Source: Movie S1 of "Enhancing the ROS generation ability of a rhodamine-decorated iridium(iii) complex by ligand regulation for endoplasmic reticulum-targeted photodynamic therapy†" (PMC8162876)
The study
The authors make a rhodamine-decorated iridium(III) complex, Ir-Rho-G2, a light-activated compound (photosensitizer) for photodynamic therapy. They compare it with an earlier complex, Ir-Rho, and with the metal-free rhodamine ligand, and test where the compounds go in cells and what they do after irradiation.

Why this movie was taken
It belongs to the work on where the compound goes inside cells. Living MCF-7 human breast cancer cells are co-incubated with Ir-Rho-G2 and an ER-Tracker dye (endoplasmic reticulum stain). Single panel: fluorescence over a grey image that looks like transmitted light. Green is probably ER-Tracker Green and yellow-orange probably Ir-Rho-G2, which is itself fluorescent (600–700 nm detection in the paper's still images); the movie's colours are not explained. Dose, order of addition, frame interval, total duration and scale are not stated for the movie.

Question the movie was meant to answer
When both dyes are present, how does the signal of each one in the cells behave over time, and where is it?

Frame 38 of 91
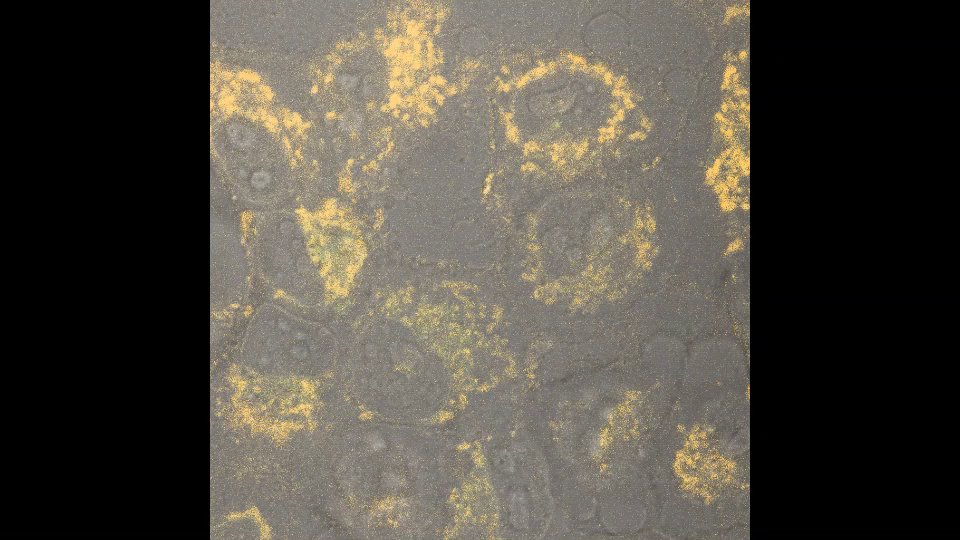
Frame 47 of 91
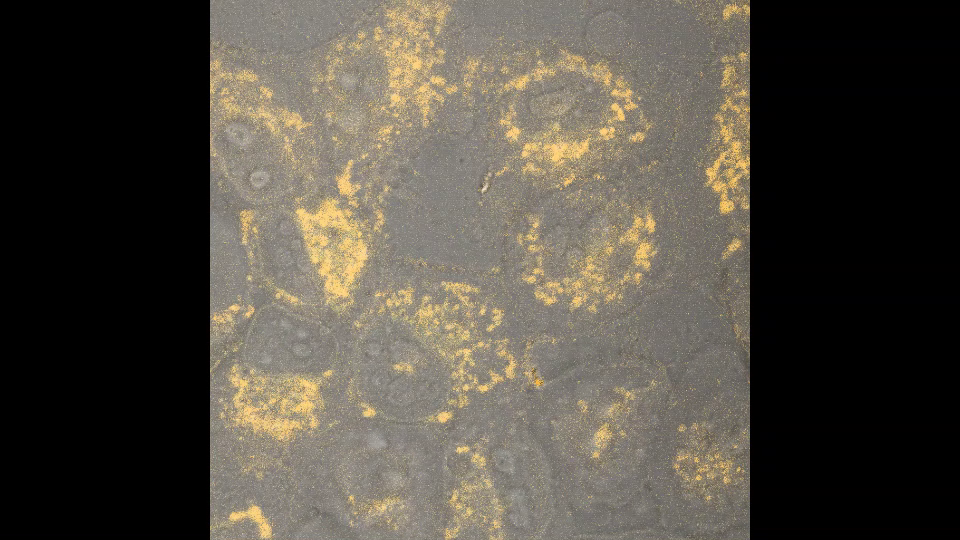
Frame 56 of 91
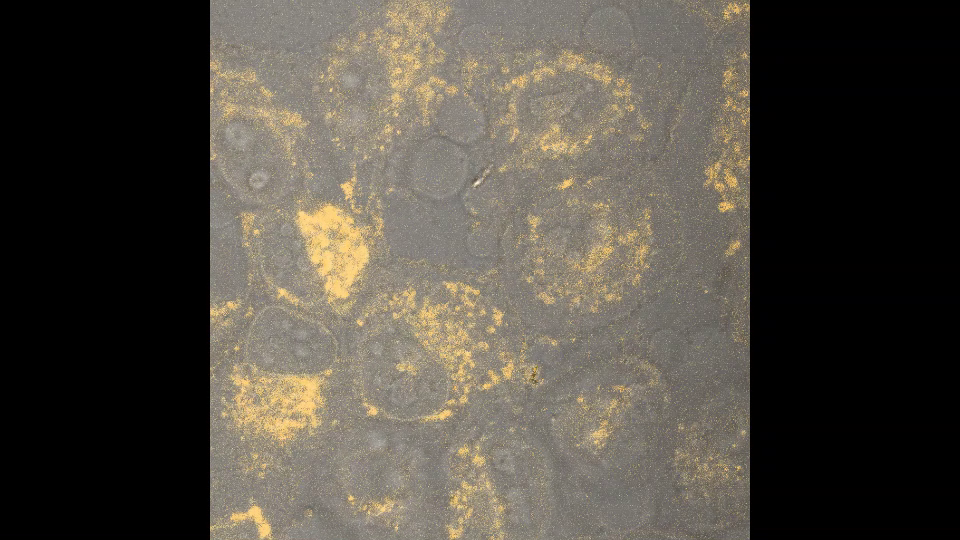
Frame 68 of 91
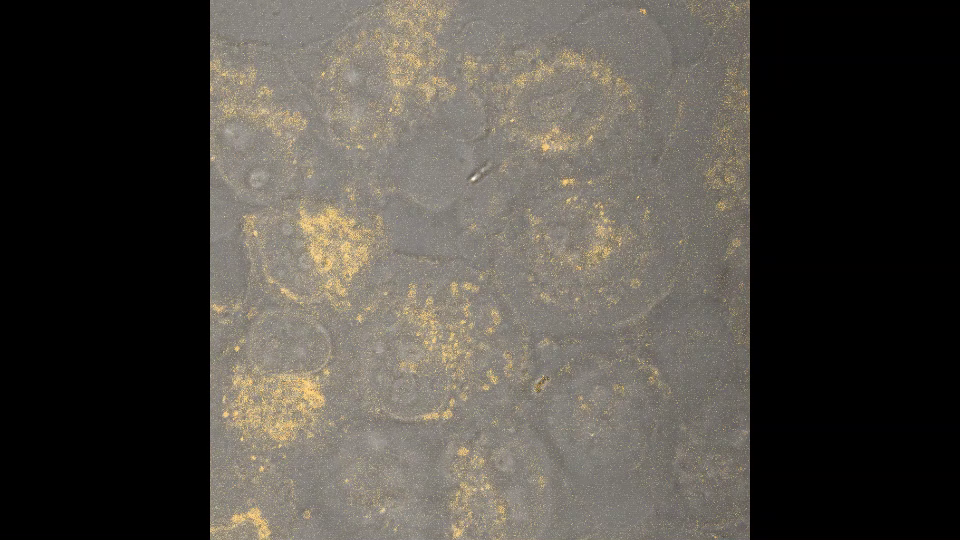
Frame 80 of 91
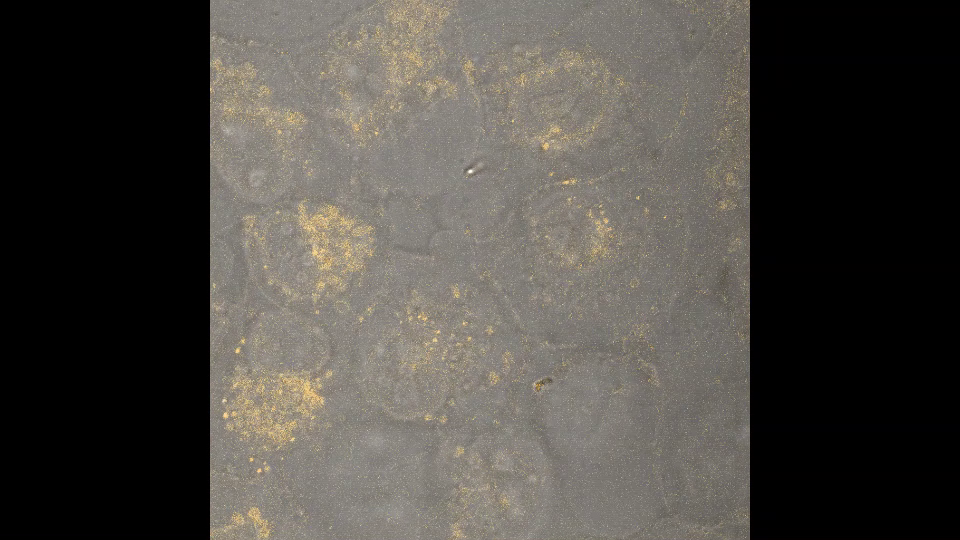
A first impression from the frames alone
Ir-Rho-G2 comes to occupy the sites ER-Tracker marked at the start, including nuclear rims. The frames show the complex starting at the cytoplasmic fringe, away from ER-Tracker. By about frames 47-60 it fills the wedge cell's perinuclear mass, runs as a thin line around the far side of that nucleus, lies as a crescent on the central nucleus and marks the patch where the ER-Tracker streak lay. A fainter rim around the round lower-left nucleus is suggested near frames 62-70. These resemble the ER-Tracker sites of frame 1. Inference: the complex may move from a first, probably mitochondrial, site to ER and nuclear-envelope membrane after damage or loss of potential. Because the two signals are separated in time, same-frame colocalization would miss this. Injured mitochondria packing around the nucleus could look similar.

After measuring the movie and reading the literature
Drug fills ER sites early, not late
The fluorescent iridium drug does end up where the ER dye had been, but in all ten cells measured the match is nearly complete within two or three time points of the drug appearing, so this one movie gives little support for a late move from mitochondria to the ER and fits the competitive uptake that the paper already reports.

No mitochondrial marker, second field or focus-locked series exists, so the proposed cause cannot be tested. What can be tested is when the complex reaches the ER-Tracker sites.

The first reader saw Ir-Rho-G2 begin at the fringe and later sit where ER-Tracker had been, including nuclear rims, and proposed a damage-driven move from mitochondria to ER.

The spatial part holds in part. At frame 50 the complex in the wedge cell correlates 0.83 with the frame-1 ER-Tracker map, against 0.41 for shifted and -0.17 for rotated controls. The intranuclear streak carries complex, and green is near zero by then.

The timing part fails. The complex is missing to frame 14, faint at 17, and on the ER map by frames 20-23 in 10 of 10 cells. With a per-cell shift search the mean match is 0.73 at frame 20, 0.78 at 23 and 0.54 at 56. It is best at frames 20-23 in 6 of 10 cells, at 38 in two and at 50-56 in two, the wedge and lower-left cells that the reader had picked. Late match beats early by more than 0.03 in none of ten and falls below it in seven. A brightness and noise control does not explain most of the fall. Core filling peaks at frame 23 in 8 of 10 cells.

The sites themselves: the streak jumps from 2.8 to 17.6 between frames 17 and 20, then brightens to 43 at frame 50 for reasons unknown. The wedge rim is strongest at frame 20, and from 23 to 56 the brightest line lies outside the old rim. The central crescent is a remnant of a fuller layer. The lower-left rim is not resolved from its outside.

Against my reading: partial correlation with the ER map rises late in 3 of 10 cells, strongly only in the lower-left (0.40 to 0.62). Fine-scale match is lost later, so late dye may sit on other membranes. Focus or medium changes coincide with the key steps, frame 20 is partly clipped, and such correlations run high between organelles.

The simplest reading is fast inward uptake into sites shared with ER-Tracker; displacement, quenching and bleaching cannot be told apart. The paper already reports competitive uptake from this movie, and Fig. S4 shows fringe clumps outside MitoTracker. Light-driven relocation of another iridium complex, to nucleoli, is published. The other movie is the same field. Only the timing, from one field, is added.

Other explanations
1. Late transfer from mitochondria to ER/nuclear envelope after damage: about 8%. For: partial r rises in 3 of 10 cells, and Y loses its frame-20 pattern (wedge r(Y,Y20) 0.66 at frame 56); patch brightens at 50. Against: 0 of 10 cells gain more than 0.03 in match, 7 of 10 lose; patch and wedge rim are labelled from frame 20; the lower-left rim is not resolved.
2. Mitochondria and ER crowded together round the nucleus, so broad correlation says little about which membrane holds the dye: about 18%. For: PMC5244660 finds Pearson values run high for markers of different organelles; late fine-scale match is weak; bright bodies lie outside the rim. Against: signal at the intranuclear streak (1 nucleus) and fine texture at frames 20-23.
3. Focus change as the main cause of the apparent inward filling: about 9%. For: transmitted r falls at those steps. Against: green at frames 20-23 still matches frame 1 at 0.81-0.91 in wedge, lower-left and central, though topL and topR fall to 0.74 and 0.51 at frame 23.
4. Green bleed-through: rejected for late frames.

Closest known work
PMC8162876 (source; passages and figures opened): same complex, same movie, ER localisation and competition with ER-Tracker. What is left as new is only the timing (match near its best by frames 20-23), and that from one field.
PMC8061408 (BT-Ir; passages opened): iridium photosensitizer leaves mitochondria for nucleoli under light. Same: light-driven relocation of an iridium complex. Differs: nucleoli, not ER/nuclear envelope, and shown with a mitochondrial tracker.
PMC5244660 (passages opened): high Pearson values for markers of different organelles; limits every r here.
PMC11766805 (listing only): dye staining nuclear membrane and ER together.
PMC3221659 (listing only): probes targeting mitochondria and ER.

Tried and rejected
The automatic lower-left contour crossed into a neighbour, and a second gave undefined values; redone and then tested with block resampling, where the frame-62 peak of a check did not hold against the outside. The first correlations used global drift only; repeated with a per-cell shift search, two smoothings and a brightness/noise control, same conclusion. s003 as an independent repeat was rejected. The core-to-fringe value of 58 for rightbot at frame 62 is a near-zero denominator and is not used as evidence. Literature searches returned no paper, by listing, on an ER-Tracker site hand-over over time.

